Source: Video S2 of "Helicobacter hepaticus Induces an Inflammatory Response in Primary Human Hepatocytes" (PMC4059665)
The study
The authors culture hepatocytes isolated from human liver specimens together with the bacterium H. hepaticus (strain ATCC 51449), in a collagen sandwich under non-microaerobic conditions, and test how the liver cells respond.

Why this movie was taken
It is one of three live two-photon recordings (6 h, 3 days, 8 days) used to check the co-culture; this one is at 3 days, with 100 bacteria added per hepatocyte. Single panel. White: DAPI, staining hepatocyte nuclei and bacteria. Green: AlexaFluor488-labelled antibody against human ICAM-1, an adhesion molecule. Red dots mark starting positions of individual bacteria and red lines are their movement tracks; both are added by software. The yellow-orange signal is not explained in the paper. Field about 150 × 150 µm, 2–4 Z-slices; scale bar 20 µm. The printed clock runs from 0:00:00 to 0:03:02 over 44 frames, about 4 s apart (stated: 3–6 s).

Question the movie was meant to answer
After 3 days of co-culture, are bacteria present, do they move and how, and is there ICAM-1 staining on the hepatocytes?

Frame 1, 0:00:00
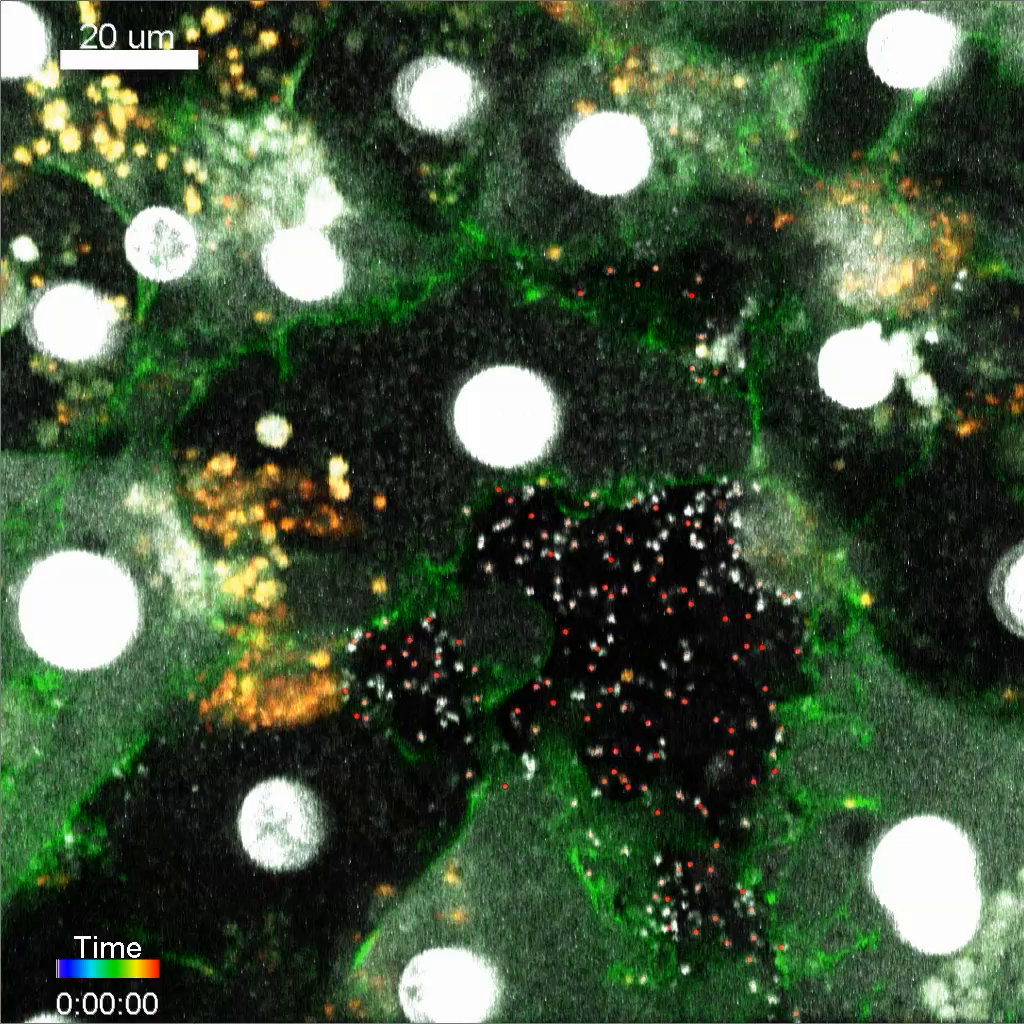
Primary human hepatocytes form a patchy layer here, sharing the culture with *Helicobacter hepaticus*. In mice this bacterium colonises the lower bowel and can reach the liver, where it has been seen in bile canaliculi. It is a slender, curved rod driven by a flagellum at each pole, and it normally needs low oxygen, so three days without microaerobic gas tests whether it persists and still swims beside liver cells. ICAM-1, a ligand for leukocyte integrins, typically rises on hepatocytes exposed to inflammatory signals.

At the start, the hepatocytes lie as broad polygonal cells with round, DAPI-bright nuclei about 10–17 µm across, a range that fits their usual mixed ploidy. ICAM-1 antibody traces their borders and the membranes lining the gaps, though without an uninfected control this shows presence, not induction. Diffuse signal inside some cells may be background or leaky membranes. The granule clusters are probably autofluorescent lipofuscin, or perhaps lipid.

Bacteria are abundant: DAPI-positive specks, many tagged as track starts, crowd a cell-free space roughly 45 µm wide and smaller pockets nearby, with few evident over the cell bodies. They probably occupy fluid between hepatocytes, though a thin optical section cannot exclude some attached to or inside cells. One frame cannot show whether they swim.

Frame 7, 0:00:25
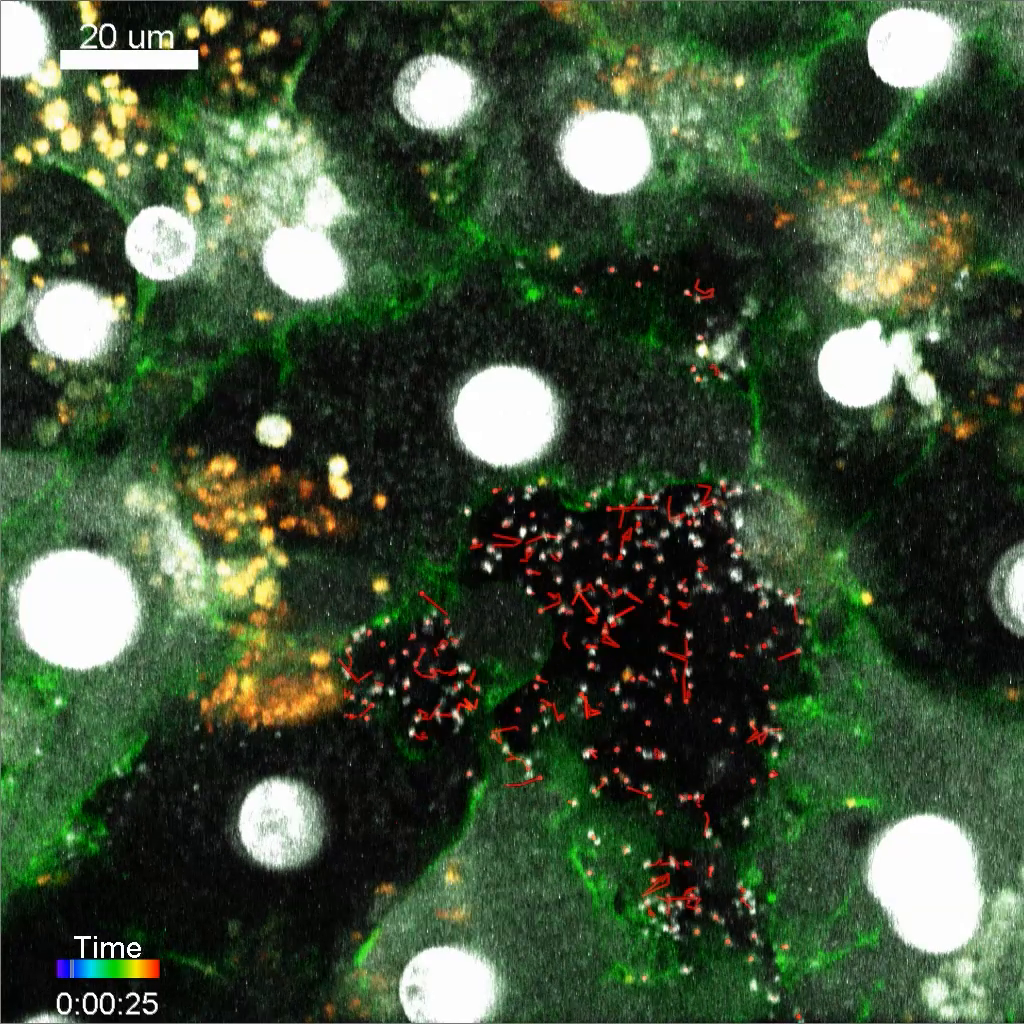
The bacteria in the spaces between hepatocytes now split into two groups: most of the bright ones in the large gap have not left their spot in 25 s, while the rest move, each on its own course. The red dots ride with the bacteria rather than staying where tracks began, so a dot without a track marks a bacterium holding still. A free cell of this size would drift away within seconds, so the still ones are probably held by membrane, collagen or the culture surface. They sit out in the gap as well as along hepatocyte margins.

The mobile bacteria leave short, angular tracks in unrelated directions while hepatocyte nuclei and borders hardly shift, so neither medium flow nor stage drift explains them. Most links between frames are a micrometre or two, and the longest are about 4-5 µm in 4 s. A slender rod diffusing freely in water would cover roughly 2-4 µm in that time, so Brownian motion could give nearly all of this and swimming is not shown. Fast swimmers would leave the thin section or outrun the tracking, and in such a crowd some links may join different cells.

Movement remains mostly within the pockets, which the hepatocytes probably confine. ICAM-1 keeps its pattern, as expected: altered expression takes hours.

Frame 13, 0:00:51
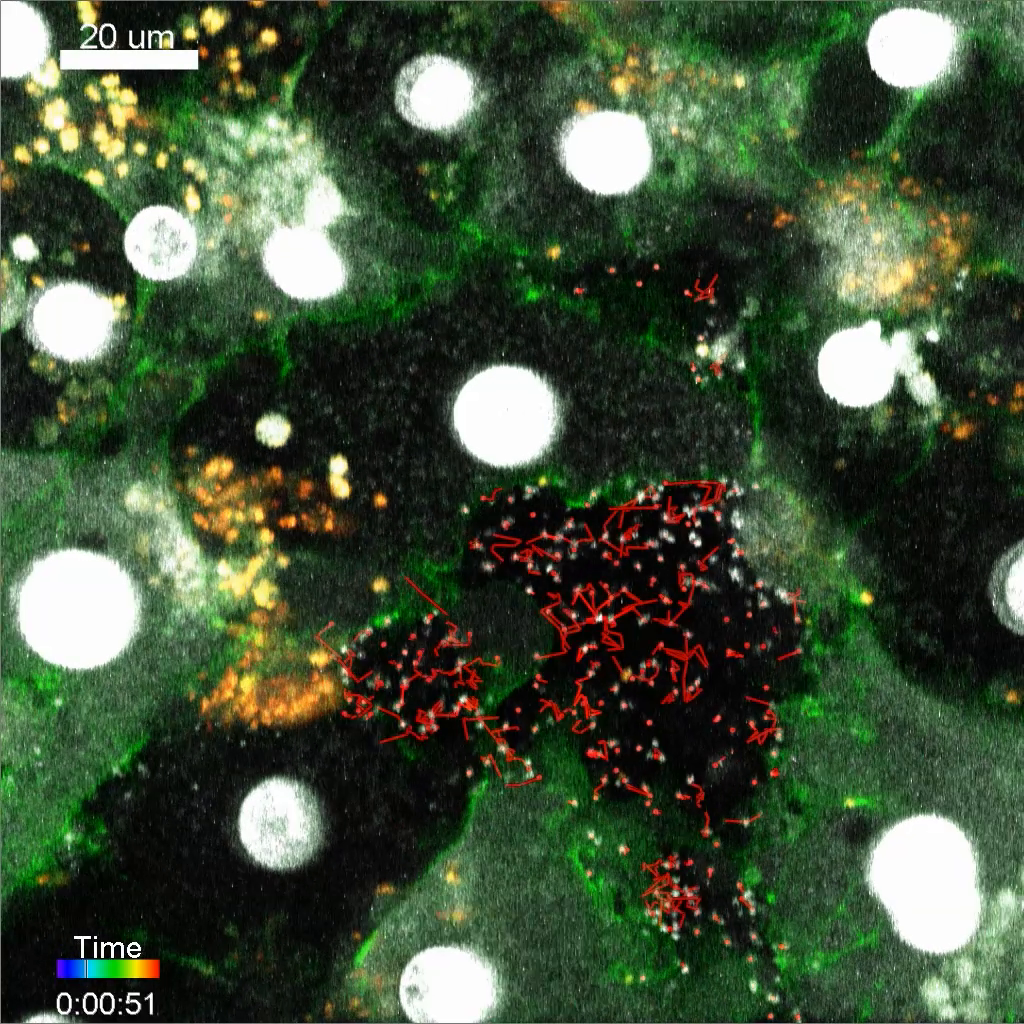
The mobile bacteria keep moving but mostly stay local: after about 50 s many tracks have become folded zigzags only 5-10 µm across. The small pocket beside the dark lower hepatocyte is the liveliest, with most of its bright bacteria changing place, whereas in the large gap most hold still between the wanderers. Known *Helicobacter* swimmers average roughly 17-39 µm/s in broth (PMC10058440), so sustained runs would escape tracking at 4 s intervals; the movie can follow only slow movement. The straight path of nearly 9 µm along the upper hepatocyte's margin was built from successive links, the longest about 5 µm. That is at the upper end of free diffusion and only weakly hints at swimming.

New segments also run through the narrow slit between neighbouring hepatocytes, suggesting that the pockets connect. Others cross the ICAM-1-stained edge onto cell bodies, but bacteria passing above or below, or mislinked tracks, could explain this, so it does not show entry. The hepatocytes keep their shape, and the ICAM-1 label keeps its pattern while dimming slightly.

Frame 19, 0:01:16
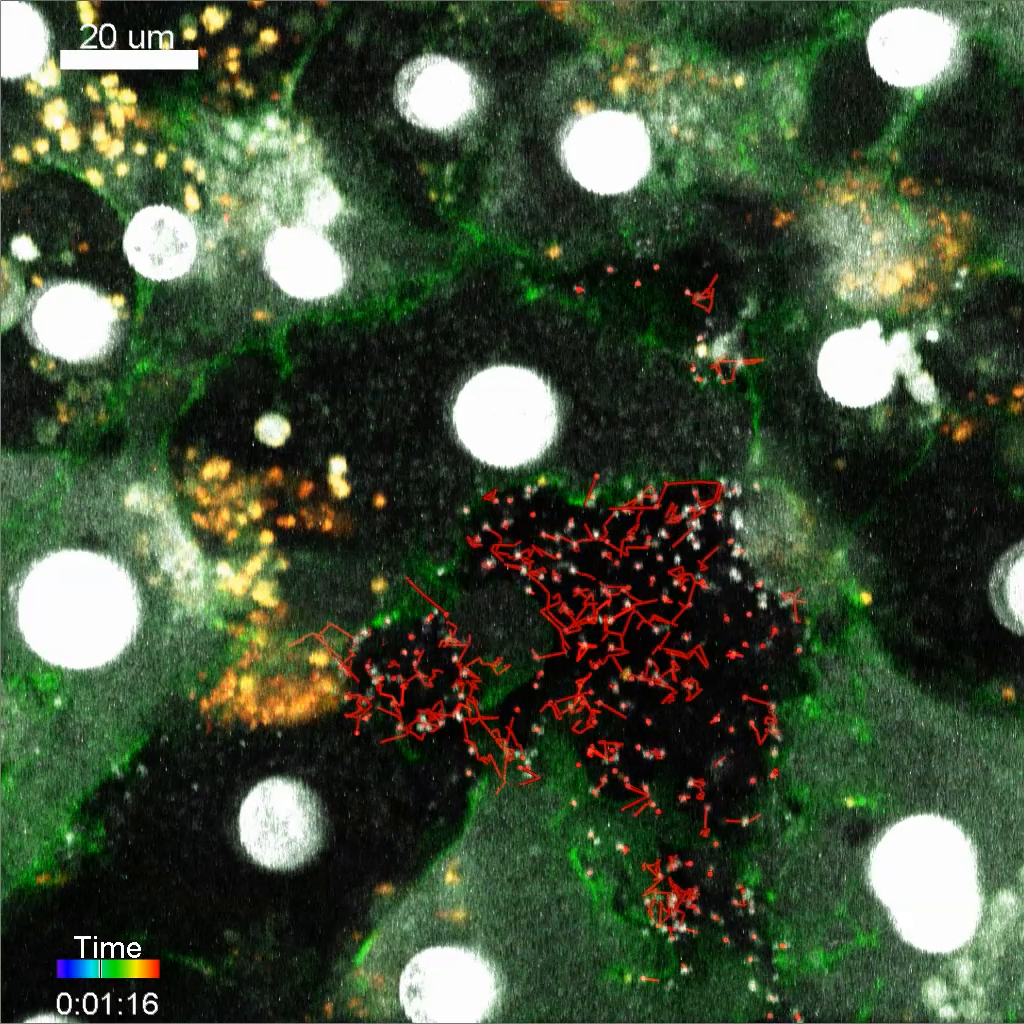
The mobile bacteria continue to explore without spreading out: over another 25 s their paths fold back within the same pockets, and neither a common direction nor an emptying of the gap appears. The display now keeps only about the last minute of each track, with old segments disappearing as new ones are drawn, so the density of the web does not measure how fast bacteria move. The knot of tracks in the lower pocket covers about 8 by 12 µm and comes from several neighbouring bacteria, so its size does not show that any one of them is confined.

Mobility is clearly uneven. Bacteria along the gap's hepatocyte margins hold their places best, more than four in five of the bright ones, and about half of those farther out in the gap are equally still. They probably adhere to membrane, collagen or the culture surface. One track at the upper hepatocyte gains a link of about 4 µm that crosses the ICAM-1-stained border. Diffusion or a wrong link could produce it, so it shows neither swimming nor entry. The hepatocytes hold their shape and ICAM-1 pattern.

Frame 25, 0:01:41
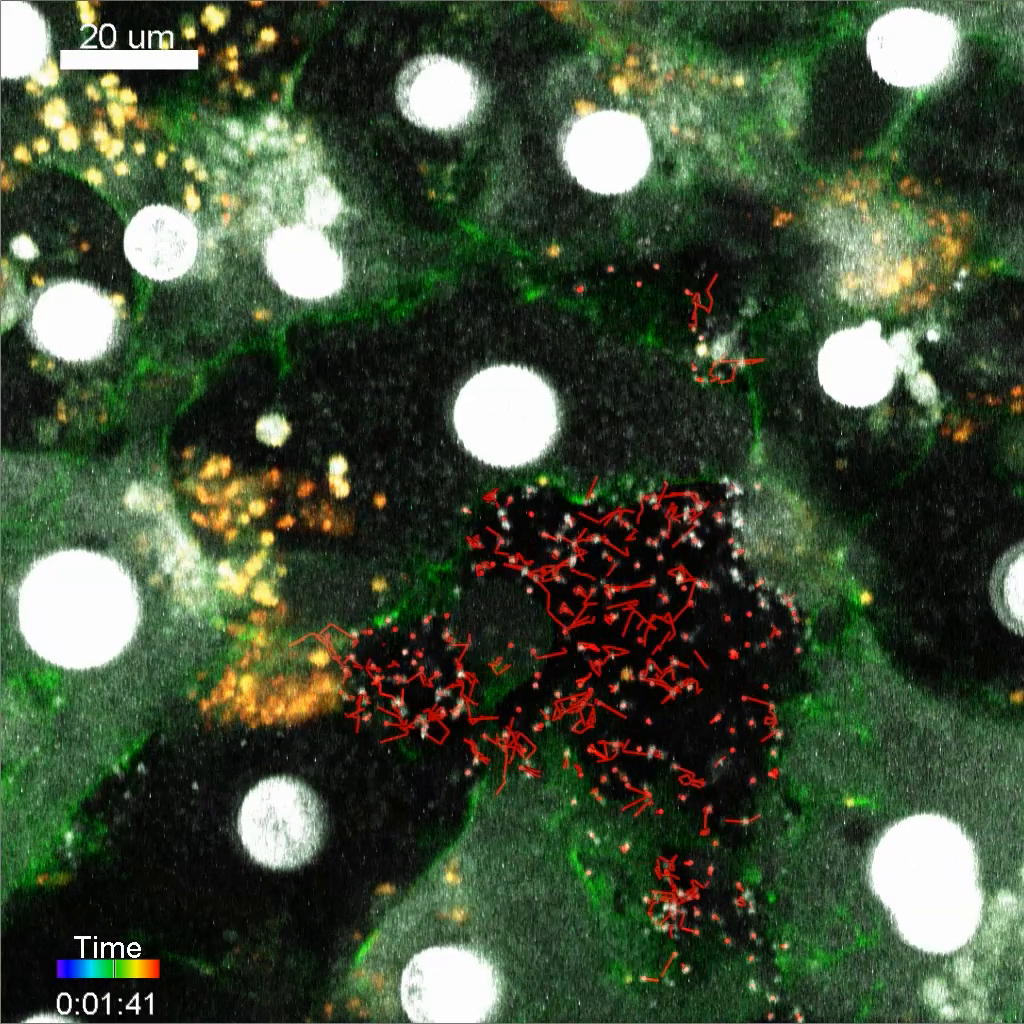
The mobile bacteria are still wandering on short, unaligned courses within the same spaces. Tracks more than about a minute old keep disappearing while new ones form at much the same rate, so neither slowing nor speeding up is evident.

One example is the straight path running from the smaller space onto the neighbouring hepatocyte. It was erased from the pocket side first, which means it was drawn outward, and nothing followed it. That bacterium probably left the optical section or was lost by the software; this does not show uptake. New steps still appear, including one of about 4 µm below the lower pocket.

Along the large gap's hepatocyte margin, clustered bacteria keep their places with little or no track, strengthening the case for attachment there. Hepatocyte nuclei and borders are steady. The ICAM-1 label has dimmed by somewhat more than a tenth at borders across the field while the autofluorescent-looking granules have not, so the loss is probably photobleaching rather than removal of ICAM-1.

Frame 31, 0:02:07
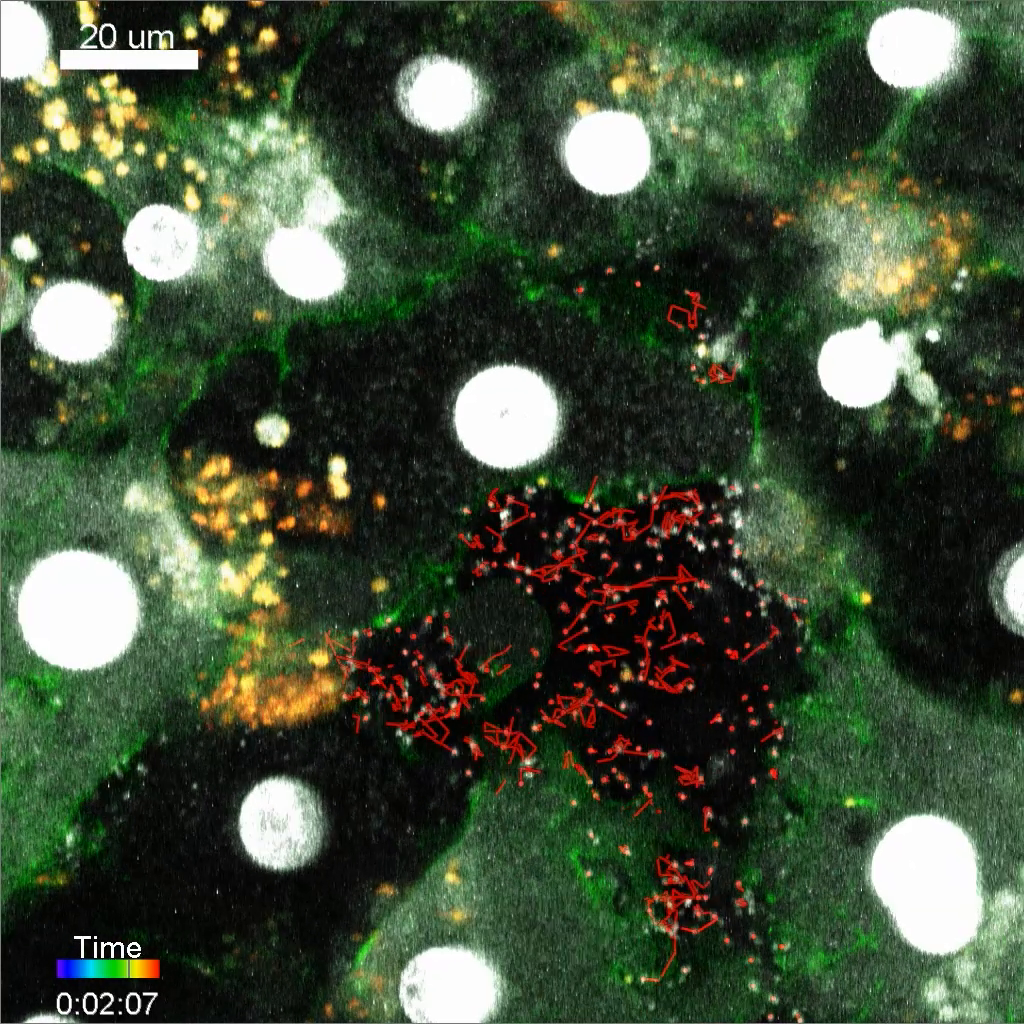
The mobile bacteria keep wandering at a similar pace. Across the large gap a nearly straight path about 13 µm long now stands out, but no bacterium was seen to run along it. Its folded far end was already there well before this interval, the near half is older than the piece between them, and that piece is a single later link of about 4 µm. Assembled out of order over most of a minute, the line is not evidence of a directed run.

Below the lower pocket, the track noted earlier now extends up into the knot. The knot is therefore probably not sealed; bacteria seem able to enter it, if the links are right, which weakens strict confinement as the explanation.

Few tracks cross the rounded, faintly stained body between the pockets, probably a hepatocyte bleb or protrusion that obstructs them. Bacteria along the margins stay put, as do many within the gap, and the hepatocytes keep their shape and ICAM-1 pattern.

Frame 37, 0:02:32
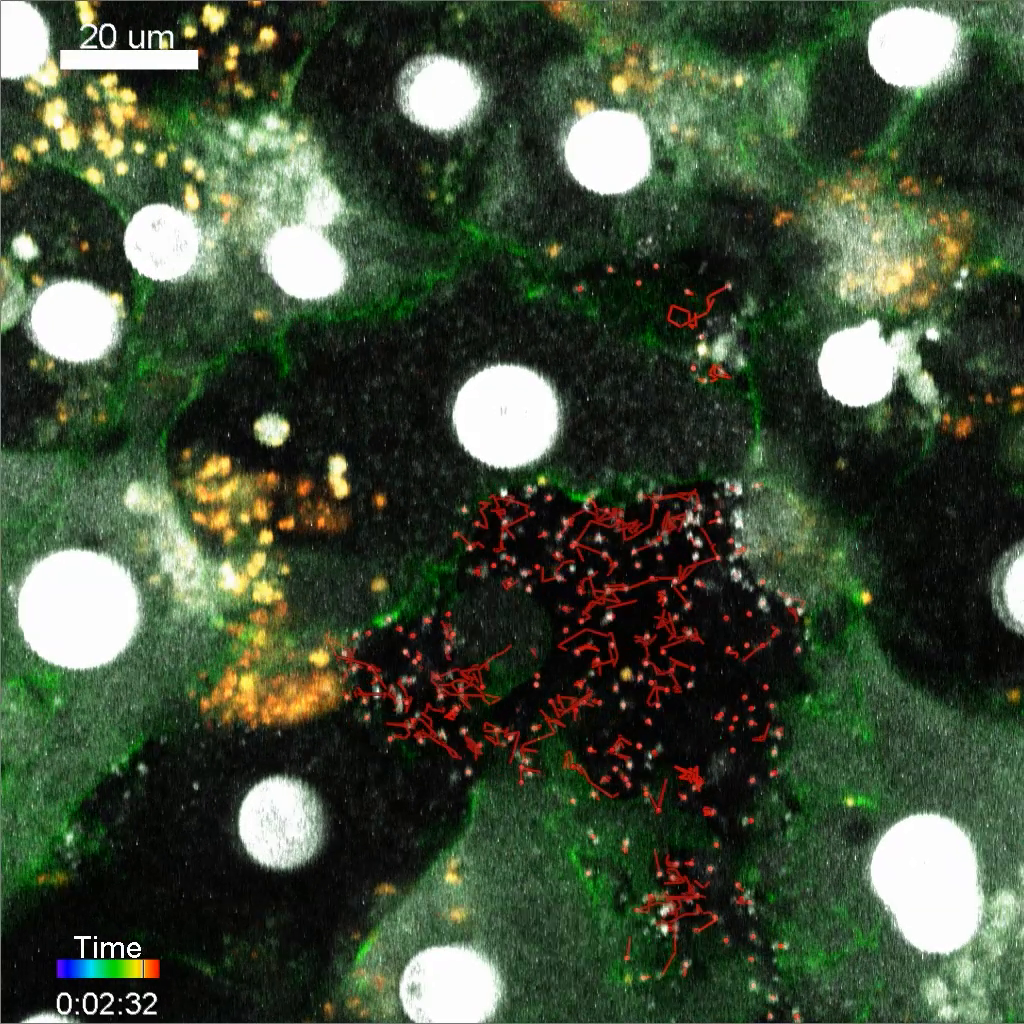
The bacteria keep their uneven pattern: many hold still, and the rest wander locally. One in the large gap gains a link of about 4-5 µm toward the upper hepatocyte in the last frame interval, roughly 1 µm/s. That is still within reach of free diffusion, so swimming is possible but not shown. By contrast, a compact star-shaped track near the gap's lower edge keeps folding within about 4 µm. It may follow a tethered or trapped bacterium, or be software swapping between close neighbours.

Tracks now nearly join through the passage below the rounded body, strengthening the case that the pockets connect. Paths of about 8-10 µm also extend over that body, so it obstructs bacteria only partly, and they probably pass above or below it.

The lower knot persists, margin bacteria stay put, and the hepatocytes keep their shape and ICAM-1 pattern.

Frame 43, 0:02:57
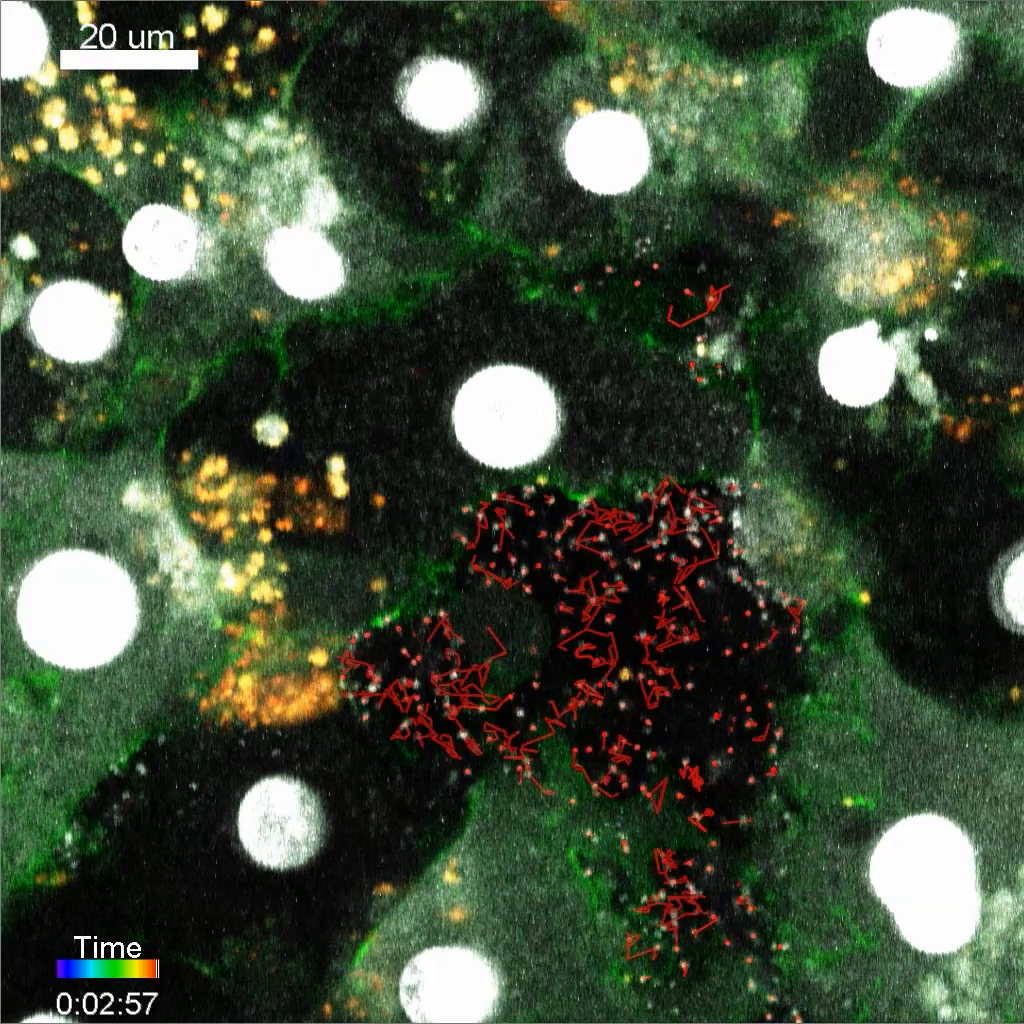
The bacteria are still mobile near the end of the recording, with no common direction and no net clearing of the pockets. The bacterium followed over the rounded body adds only one sharply reversed step of about 4-5 µm, then no more, so it probably left the section or was lost. Another track approaches the upper hepatocyte's ICAM-1-stained margin and turns back, as expected if that membrane bounds the space. Straight paths remain rare, and no link is longer than free diffusion could occasionally give.

The star-shaped track still folds within about 4 µm, consistent with a tethered or trapped bacterium. Nearby, between the large gap and the lower knot, a bacterium that had jittered almost on the spot now shifts away in steps of about 3 µm, as if it had come loose, unless the software switched to a neighbour.

After three days, bacteria are therefore abundant and some of them are mobile, though many are held in place. The ICAM-1 label persists at hepatocyte borders in an unchanged pattern, about a quarter dimmer than at the start, probably from photobleaching; induction is not shown here.

